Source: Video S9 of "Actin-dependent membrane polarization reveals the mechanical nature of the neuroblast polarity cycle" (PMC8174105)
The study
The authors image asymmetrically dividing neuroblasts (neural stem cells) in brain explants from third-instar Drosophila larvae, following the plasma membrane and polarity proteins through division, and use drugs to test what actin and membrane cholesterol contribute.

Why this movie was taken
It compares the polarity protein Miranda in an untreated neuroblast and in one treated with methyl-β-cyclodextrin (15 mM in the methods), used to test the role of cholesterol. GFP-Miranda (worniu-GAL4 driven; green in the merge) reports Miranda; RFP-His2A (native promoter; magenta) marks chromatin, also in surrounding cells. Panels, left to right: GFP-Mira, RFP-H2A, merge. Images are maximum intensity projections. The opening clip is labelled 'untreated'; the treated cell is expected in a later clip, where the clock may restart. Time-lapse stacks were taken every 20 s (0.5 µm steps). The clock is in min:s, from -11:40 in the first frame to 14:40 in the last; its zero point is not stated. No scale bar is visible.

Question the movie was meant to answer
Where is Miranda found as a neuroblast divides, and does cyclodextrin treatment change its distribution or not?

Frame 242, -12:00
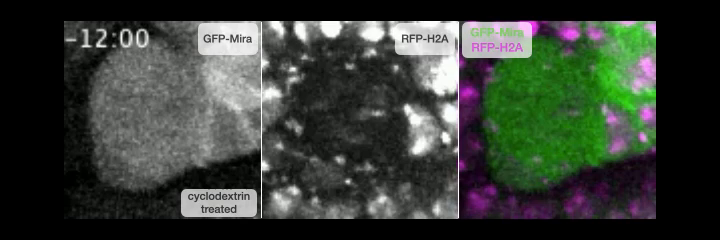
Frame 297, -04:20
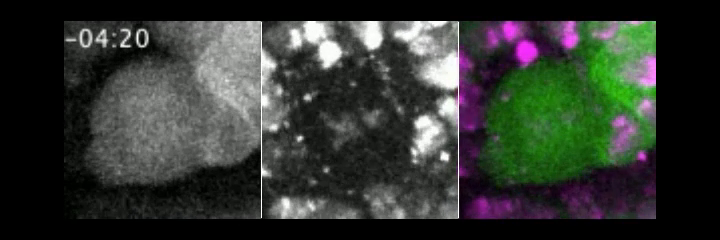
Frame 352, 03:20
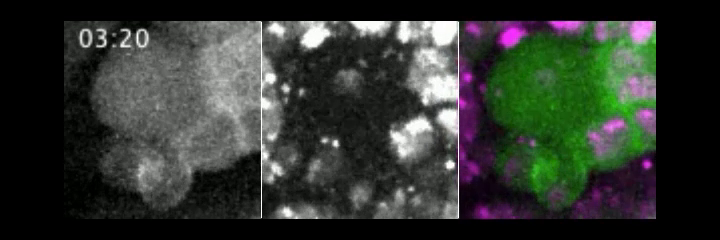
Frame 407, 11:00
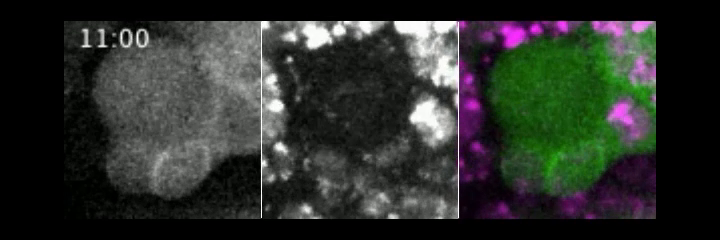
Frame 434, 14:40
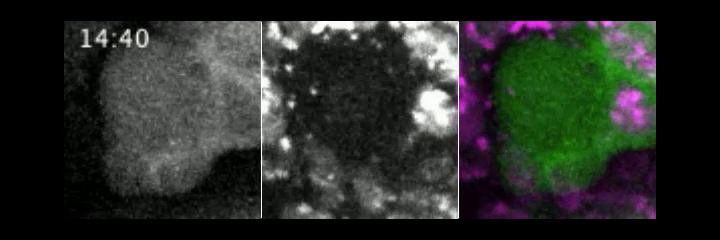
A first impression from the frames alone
The treated GMC gains Miranda late, mainly on its contact side rather than on its free basal cortex. In the frames the treated neuroblast shows no basal crescent through metaphase and anaphase, and at 02:40 the bud's interior is dimmer than the neuroblast. By 04:20 the GMC has a Miranda outline, brightest on the inner edge facing the neuroblast and older cell, and an arc persists there to about 12:40. The untreated GMC instead begins with a basal cup and then shows a fairly even ring. Known: telophase rescue can return Miranda to the membrane after a failed metaphase crescent. Inference: Miranda may bind preferentially to membrane added or gathered at cleavage, or to a contact domain, so that this late route does not need the cholesterol-dependent step. Two abutting membranes and movement of the GMC into the imaged depth could add signal.

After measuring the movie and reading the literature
Treated daughter cell gathers Miranda at contacts
In the one cholesterol-depleted fly neural stem cell shown, the newborn daughter gathers the fate protein Miranda mostly on the side touching its mother and an older sibling; the one untreated daughter shows a weaker, temporary bias the same way, and why this happens could not be tested.

The test that would decide the cause, a Miranda-to-membrane ratio in single slices, cannot be run: this movie has one treated cell, no membrane marker and only projections. What follows describes one treated and one untreated division.

The untreated neuroblast builds a basal Miranda cup and hands it to its small daughter. The treated neuroblast shows almost none in projection, yet its daughter ends with a Miranda cap. Does that cap sit on the contact side? In this daughter, yes. The side facing the older sibling reads 189-203 and the free bottom 78-94 between 03:40 and 06:00; the neuroblast-facing side is as bright. The contact side exceeds the free edge at 29 of 29 distinct time points from frame 353 to 420, by ratio and by local excess, although the local difference is small late on (32 against 28 at frame 406). The older cell, at 42-62, is too dim to supply it in a maximum projection.

Two parts of the description fail. A faint rim is already there at 01:20-02:00, on the bud edge touching the older cell. And the untreated ring is not even: its cup fades at the free bottom, stays bright beside older cells and fills in on the inner side by about 05:40. That bias is weaker and passing: contact exceeds free edge locally at 23 of 38 points and reverses from frame 166.

The simplest account is known late recovery onto membrane that is richest at contacts. Telophase return of Miranda after a failed crescent is established under other perturbations, and the neuroblast/daughter interface gains membrane extensions and actin soon after closure. In the paper's untreated GFP-PH cell, interface and free edge are equal, about 57, at 05:40, and about 130 and 59 at 12:20. Three things weaken this account: PH counts both apposed membranes; the published extensions enter the neuroblast; and the PH rise seems later than the cap. A tilted residual crescent, carried round as the daughter moved about 20 pixels in a minute, remains possible; chromatin staying at the free pole argues against it. Selective recruitment to the contact is also possible. Independence from cholesterol is not shown.

The paper measures Miranda only at anaphase onset (Fig. 4D,E) and does not describe the daughter. Nearest is PMC5783611; what is left as new is the contact bias of returning Miranda, in one cell.

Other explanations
1. Selective Miranda recruitment to the contact or cleavage domain beyond membrane amount (about 20%). For: stronger bias than untreated; cap opposite the GMC chromatin, which stays at the free bottom; PH rise is later. Against: weaker bias also in the untreated cell; one cell, no membrane ratio. Untested.
2. Weak tilted residual crescent, inherited and carried to the inner side (about 20%). For: rim at 01:20-02:00 on the side that becomes brightest; GMC moves about 20 pixels between 02:40 and 03:40 and the patch goes face-on to edge-on; the paper says polarization is still detectable after treatment. Against: chromatin does not turn with it (two-dimensional view only); the neuroblast-facing top also fills. Untested without z-stacks.
3. Projection, blur or older-cell signal (about 5%). Against: maximum projection does not add overlapping cells; older cell 42-62 against cap 165-215; local excess 62-86 already allows for neighbour background; arc follows the GMC outline. Depth change may still modulate brightness.

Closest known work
Nearest: PMC5783611 (passages opened). With active aPKC, Miranda was cytoplasmic in 89% of metaphases (n = 53 is interphase control; metaphase n as in its Fig. 3 supplement) yet at the basal cortex in 12 of 12 telophases; uniform membrane binding in interphase through the BH motif. Same: late return. Different: no cyclodextrin, no contact-side bias in passages read. Left as new: a contact-biased distribution of the returning Miranda, in one treated cell.
PMC5526833 (passages opened): metaphase crescent lost in 80% when mira mRNA is held apically, rescued at telophase; no GMC contact measurement seen.
PMC6138640 (opened): neuroblast/last-born-GMC interface with midbody, membrane extensions and actin; Miranda not examined in passages read.
PMC8174105 (source, opened): anaphase reduction by cyclodextrin.
PMC6361133 (passages opened): aPKC inhibition alters Miranda; no contact enrichment in passages read.

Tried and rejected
Rejected: additive overlap (maximum projection, older cell too dim); saturation; repeated display frames (removed). Rejected parts of the first reading: no membrane signal through anaphase; fairly even untreated ring. Not run because impossible here: Miranda/membrane ratio, single-slice check, more treated cells, BH-motif mutant. Weak points: hand-fitted ellipses, approximate before frame 351; fixed boxes for neuroblast and older cell; fixed column for the GFP-PH profile; supplement 5 opened but not viewed.

